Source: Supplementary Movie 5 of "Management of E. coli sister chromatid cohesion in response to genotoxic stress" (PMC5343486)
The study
The authors damage the DNA of living Escherichia coli with drugs, mainly mitomycin C (MMC, a DNA crosslinker), and test what RecN, an SMC-like protein made in the SOS response to DNA damage, does for sister chromatids and repair.

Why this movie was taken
It is the recN mutant half of a pair; Movie 4 shows wild-type cells under the same regime. Cells sit in a microfluidic chamber at 37 °C and receive fresh minimal medium for 20 min, MMC (10 µg/ml) for 10 min, then clean medium for about 3 h. Single panel, greyscale fluorescence, spinning disk confocal, 63x. The paper says division and nucleoids were followed; the signal is probably the nucleoid marker HU-mCherry used elsewhere in the paper, but this is not stated for this movie. One image every 3 min, 81 frames, so about 4 h if none are missing. No clock or scale bar is printed, and the frames at which MMC enters and leaves are not marked.

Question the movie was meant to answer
How do cell division, cell shape and nucleoids behave in recN mutant cells before, during and after a brief MMC exposure?

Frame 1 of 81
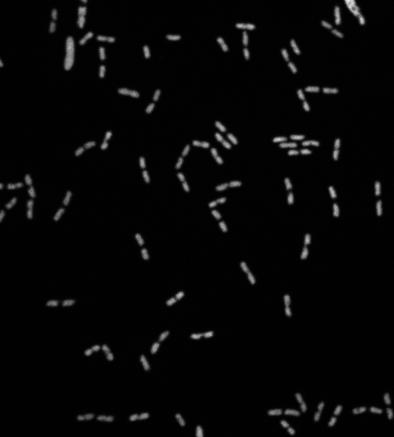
These are *E. coli* cells lacking RecN, and the signal outlines their nucleoids, probably through HU, a protein that coats the chromosome; cell envelopes are unseen, so division must be inferred from how nucleoids move apart. In growing *E. coli*, sister chromatids stay briefly cohered behind the replication fork, then separate into two nucleoids, and the FtsZ ring divides the cell in the DNA-free gap between them. MMC crosslinks the two DNA strands, blocking forks and leading to breaks. RecA filaments then trigger the SOS response, in which SulA blocks FtsZ and RecN is strongly induced. RecN is thought to keep or bring sisters together so that a broken chromosome can be repaired from its intact copy. The experiment asks what happens when that help is missing.

By the stated schedule MMC has not yet arrived, and the population looks to be cycling normally. Most nucleoids are short, compact rods lying end to end in pairs; some are two-lobed, as sisters finish separating, while others sit clearly apart, in cells about to divide or just divided. Small clusters are probably recent siblings. A few cells are already abnormal: one near the top is broad and evenly filled, so it may be arrested or dead, and thick, bright cells at the top edge and upper right corner are probably filaments from spontaneous damage. Losing RecN alone has thus not stopped segregation in most cells.

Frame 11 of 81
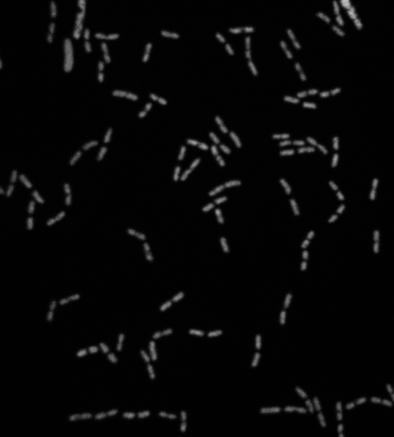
The recN mutant cells keep growing, segregating and dividing through this half hour, although by the stated schedule MMC entered after about frame 7 and is now due to be washed out. Nucleoids lengthen and become two-lobed, then their sisters part, and the area they occupy grows by about a third. Several two-nucleoid cells now form four-nucleoid chains, and one pair at the right edge has resolved into two well-separated, two-lobed sets. Other chains have bent sharply between their halves, as daughters do when a finished septum lets them pivot.

A visible effect is probably still too early. MMC must first be reduced inside the cell to become reactive, then forks must meet the crosslinks, and SulA must accumulate before FtsZ is blocked. Septa already well advanced would still close.

The broad, evenly filled cell near the top has not lengthened while its neighbours have, so it is probably arrested or dead.

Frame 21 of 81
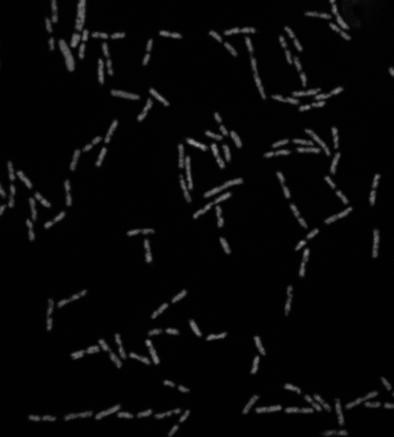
The recN mutant cells now appear to be passing from normal cycling into the damage response: they keep elongating, but clean segregation and separation become rarer. By the schedule MMC left about half an hour ago. Nucleoids have lengthened by nearly half, and several gaps between sisters have narrowed or filled. Two-lobed pairs in the central cluster and in the bent chains on the right now read as nearly continuous rods, although the signal dims and blurs midway, which may hide the narrowest gaps.

Probably forks are stalling at crosslinks while SulA holds FtsZ inactive, so DNA spreads through a growing, undivided cell. Since RecN is absent, the closing gaps need not mean renewed sister cohesion; decompaction, or continued replication without full segregation, would look similar.

One cell has probably lysed already. The thick, bright filament in the upper right corner drops to a faint ghost within one sampling interval, and the ghost then fades. It was abnormal before the drug was due, so MMC need not be the cause.

The block is not uniform. One right-hand pair moved apart before one partner vanished without residue, probably carried off, suggesting a late septum closed, and some cells still hold distinct nucleoids.

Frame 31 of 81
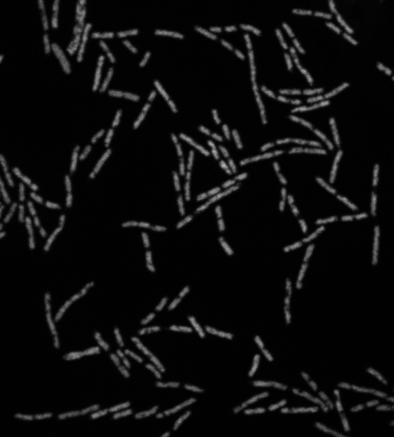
The recN mutant cells are now separating into two behaviours: all of the tracked living cells keep growing, but only some still complete division, as expected if SulA is accumulating unevenly. The clearest block is a long cell in the upper centre. Its DNA extends by roughly half, and its internal gaps close into one beaded, nearly continuous strand. In the curved bundle to its right, two neighbouring nucleoids also join into one arc, most simply because growing DNA fills an undivided cell. Without the envelope, though, tight end-to-end contact remains possible.

Elsewhere the nucleoids of one chain slip past each other, and a pair near the upper left drifts apart, so some septa have closed, perhaps ones already committed or in lightly damaged cells.

One of the two long parallel rods in the central cluster, which read as nearly continuous at first, reopens its gaps within about a quarter of an hour and resolves into four lobes. Joining can therefore be brief, and growth and some segregation continue without RecN; whether repair succeeds is not yet visible.

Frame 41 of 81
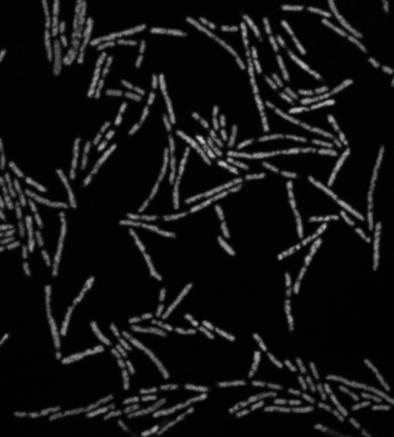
The *recN* mutants are now filamenting more widely: many cells keep growing and probably copying DNA, but septation fails in a rising share, about 90 min after the scheduled MMC washout. SOS outlasts the drug because crosslinks and breaks persist after it is gone, so RecA filaments probably keep SulA production on.

At the right edge, a two-nucleoid cell lengthens by more than half as its DNA becomes one strand; a former pair near the top centre likewise loses its gap. Beside the central cluster, one half of a four-nucleoid chain slides free early, so a septum had probably closed, then elongates into a nearly continuous strand. A completed division therefore does not mean escape from damage.

Other work describes RecA- and RecN-dependent nucleoid compaction early in SOS. Here DNA mostly stays beaded and spread along the filaments, which fits RecN's absence but needs Movie 4 for comparison. Short, paired nucleoids persist in the clusters, so some cells still segregate.

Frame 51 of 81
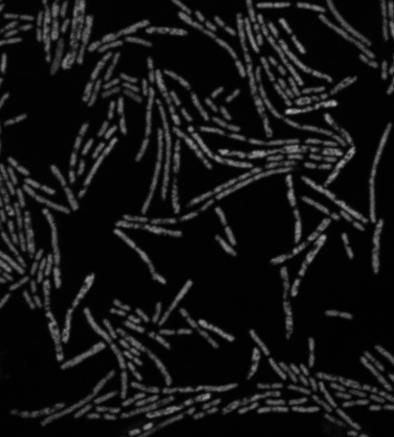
The *recN* mutants are now diverging in growth as well as division, about two hours after the scheduled MMC washout. In the upper centre, the curved DNA strand beside the long straight filament lengthens substantially, although end-to-end contact with another cell cannot be excluded. In contrast, several isolated rods in the lower half lengthen by only about 10–20%, while the field's nucleoid area grows by about a third, partly through arrivals. Persistent damage may now be slowing growth itself, not just septation.

Meanwhile, cells with short, separated nucleoids multiply along the left edge, and the central fan unpacks as its members pivot and slide apart. These lineages are probably lightly damaged or repaired, so RecN is not essential for every cell to resume cycling.

In some filaments the DNA turns broad and mottled with dark gaps, notably in the lower left and right of centre. Disordered segregation or degradation at unrepaired breaks could cause this, as could cell widening. The mid-interval dimming affects the whole field, so it does not indicate DNA loss.

At the lower right margin, a short, bright nucleoid is replaced within one sampling interval by a small haze. This may be a lysis, although cells there also drift out of focus.

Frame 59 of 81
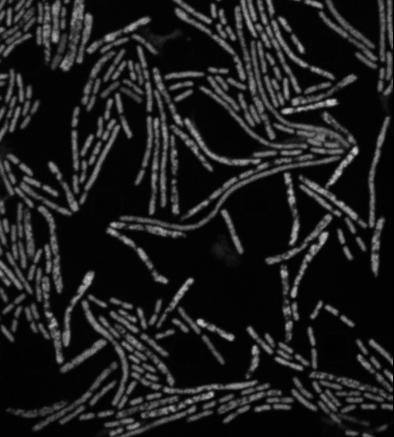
Some *recN* mutant cells are now probably lysing, almost two and a half hours after the scheduled MMC washout. Near the upper left, a beaded cell vanishes abruptly and leaves a diffuse smear in its place, as released DNA with bound protein would. Later, a short cell below the centre is replaced by a faint cloud. Almost at the same time, the broad, mottled filament in the central bundle disappears, with haze among its right-hand neighbours, which rearrange at once. Detachment by flow could also remove these cells, but not so easily explain the residues. Irreparable breaks followed by envelope failure are plausible; induced prophage lysis cannot be tested here.

Others stay blocked but alive: an isolated two-lobed rod below the bundle becomes continuous, and a long strand beneath the bundle loses its gaps and buckles, as growth between pinned ends would cause. Short, separated nucleoids become more numerous on the left, partly perhaps by entry from outside, so outcomes continue to diverge.

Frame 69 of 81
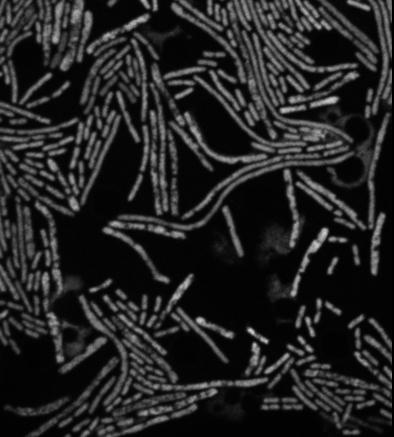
Lysis is spreading through the *recN* mutants that stayed blocked, nearly three hours after the scheduled washout, while dividing lineages fill the space. Right of centre, the curved filament vanishes within one or two sampling intervals and leaves a cloud. At the lower edge, a beaded filament packed against short cells is then replaced by one of the largest clouds so far. Soon after, the beaded filament right of centre, the swollen-ended cell at the lower left and the bright cell at the tip of the central bundle go the same way. These clouds stay put under flow, which strengthens the case for lysis over detachment.

Filaments probably fail once unrepaired chromosomes can no longer sustain envelope synthesis, or through induced lytic genes. The residues beside the bundle and at the lower edge surround round voids, perhaps swollen envelope remnants or bubbles.

Another cell fails differently: near the lower centre, a two-lobed rod shortens by about a quarter within one interval and then brightens, as a cell whose cytoplasm collapses might.

Other survivors barely grow: below centre, one rod loses its internal gap with little lengthening. Meanwhile, short, separated nucleoids multiply at the upper right. On the left, whole chains swing in, so crowding there reflects movement as well as division.

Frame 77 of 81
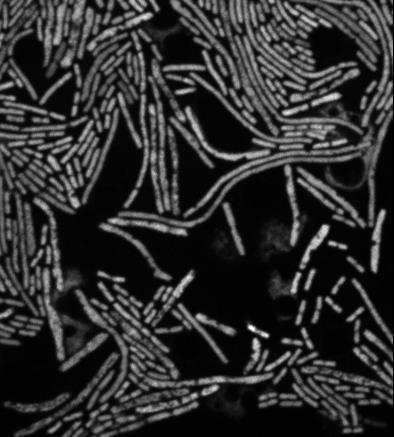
The *recN* mutants are now sorting into lineages that cycle and cells that have stalled, more than three hours after the scheduled washout, and I see no clear new lysis. On the left, some longer nucleoids resolve into separated lobes, and short, paired nucleoids multiply and pack into aligned rows, so segregation and probably division work without RecN there. These cells presumably repaired their damage or escaped most of it, letting LexA recover and SulA be degraded by Lon.

The long curved pair still extends at its right end, so blocked division has not stopped growth. The isolated rods below it hardly lengthen.

Right of centre, the beaded filament's DNA parts near its lower end, leaving a short, distinct piece beside a swollen remainder. That could be a late division near the pole, as recovering filaments do in other work, or merely segregation.

The older clouds persist almost in place, suggesting that the released DNA is trapped or stuck to the surface.

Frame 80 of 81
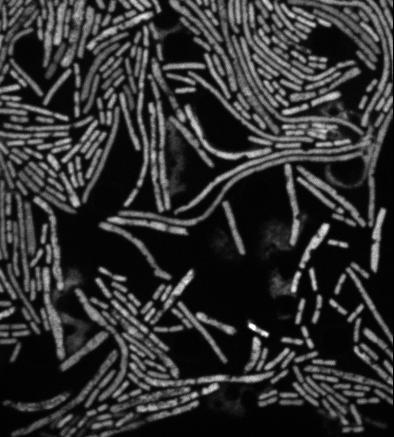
Lysis continues among the blocked *recN* mutants nearly three and a half hours after the scheduled washout, so the pause in my last note was not an end to it. In the upper centre, the beaded, patchy filament beside two long parallel ones stays intact for one sampling interval, then is lost within the next. A faint cloud is left along its former length, wider than the cell. That fits sudden envelope failure, with DNA and its bound protein spreading out once turgor and confinement are gone. The patchy DNA beforehand suggests a badly damaged chromosome, but the two similarly beaded neighbours survive, so this appearance alone does not predict death.

The tip of the adjacent curved strand then advances toward the vacated area, by growth or by sliding. Elsewhere, the stalled rods hardly change, while lineages with short, paired nucleoids persist and shift within their rows. Nine minutes is too short to tell whether the remaining filaments will recover, and only Movie 4 can show how much of this death reflects RecN's absence.

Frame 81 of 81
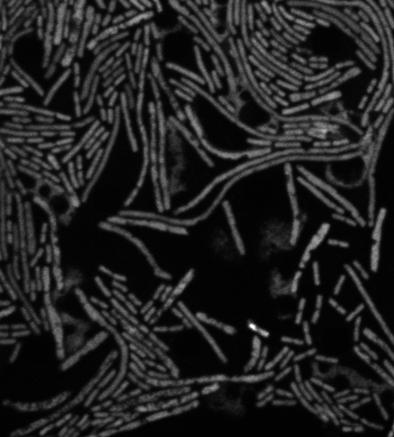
Blocked *recN* mutants are still lysing at the end of the movie, and at least three long cells probably fail within this single sampling interval. In the upper-centre bundle, a broad, dim filament is replaced by web-like residue around round voids. The same happens in the packed group on the left, and a filament at the lower right becomes a cloud. Neighbouring short cells pivot and slide where the upper-centre filament was, as expected when a cell in a crowded bundle loses turgor and stops bearing load.

The upper-centre and left cells were dim and mottled beforehand, possibly from DNA degraded at unrepaired breaks or diluted by continued growth. The field-wide dimming now is not DNA loss.

The long curved strands and stalled rods persist, beside lineages with short, separated nucleoids. Without RecN, a brief MMC exposure therefore leaves mixed fates: cycling, filamentation, arrest and delayed lysis. Attributing any of these to RecN's absence requires Movie 4.

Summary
Growing *E. coli* copies its chromosome, separates the sisters and divides between them. MMC crosslinks DNA and blocks replication forks; RecA filaments then induce SulA, which inhibits FtsZ, and RecN, which is thought to aid repair by holding sisters together. These cells lack RecN.

From 0 to 30 min, through the scheduled MMC pulse (20–30 min), most nucleoids segregated as short pairs. By 60–90 min gaps between sisters were closing in some cells, briefly in at least one, and by 120 min filamentation was common: cells still grew, but septation probably failed. By 150 min fates had split into long filaments with continuous or beaded DNA, rods that grew slowly, and lineages with short, separated nucleoids. One filament, already abnormal at the start, was lost at about 39 min. Between 160 and 240 min blocked cells repeatedly vanished abruptly, leaving clouds that suggest lysis, with several in the last interval, while short-nucleoid lineages packed the chamber. Clock times assume 3 min per frame; 81 frames outlast the stated schedule by about half an hour.

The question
The movie answers this largely. Before MMC, most *recN* mutants segregated and divided normally (frame 1). During the pulse and shortly after, little changed (frame 11). Later many cells filamented, with nucleoids merging into beaded or continuous strands (frames 31–51); some swelled, stalled or probably lysed (frames 59–81). Others kept or regained short, separated nucleoids, so RecN is not essential for every cell to go on dividing (frames 51, 77).

In Movie 4, wild-type nucleoids also merge and cells filament, but most then return to short nucleoids: their typical length more than doubles, then falls back to its starting value, and separate nucleoids increase about sixfold. In the *recN* movie typical length stays about 1.6 times its start and the number only doubles. Clouds also appear late in wild type, so lysis is not unique to *recN*. Movie 4 has fewer frames and abrupt jumps, so times cannot be matched. Other work likewise finds that *recN* cells filament extensively after MMC without compacting their nucleoids [PMC10165496].

The limits are that drug entry is unmarked, the signal is only probably HU, and division and cell shape are inferred without an envelope marker. Crowding and migration prevent counting survivors.

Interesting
1. Death is late and abrupt. Filaments persist for hours, then vanish within about 3 min, leaving residue around round voids (frame 81, upper centre and left) that do not sit on the chamber's regular support posts. Unrepaired DNA may eventually weaken the envelope, or SOS may induce prophage lysis genes. I am fairly confident of lysis, not of its cause. Test with membrane and propidium iodide dyes in prophage-free *recN* cells.

2. Growth slows and nearly stops in some isolated rods. One in the lower centre keeps its length from frame 59 to 81, and one below the central bundle adds only about 6% after frame 69, while long curved filaments elsewhere extend. Growth arrest may therefore be separable from the division block. I am moderately confident; the rods may have shed daughters. Test by tracking single cells with an envelope marker, an SOS reporter and a label for new protein synthesis.

3. One two-lobed rod near the lower centre shortens by about a quarter between frames 59 and 60, then becomes the brightest cell in its area. Sudden loss of turgor concentrating the DNA and its protein would fit; extreme DNA compaction or excess HU could also contribute. My confidence is low, as this is one cell. Test with an independent DNA stain, a cytoplasmic marker and a viability dye.

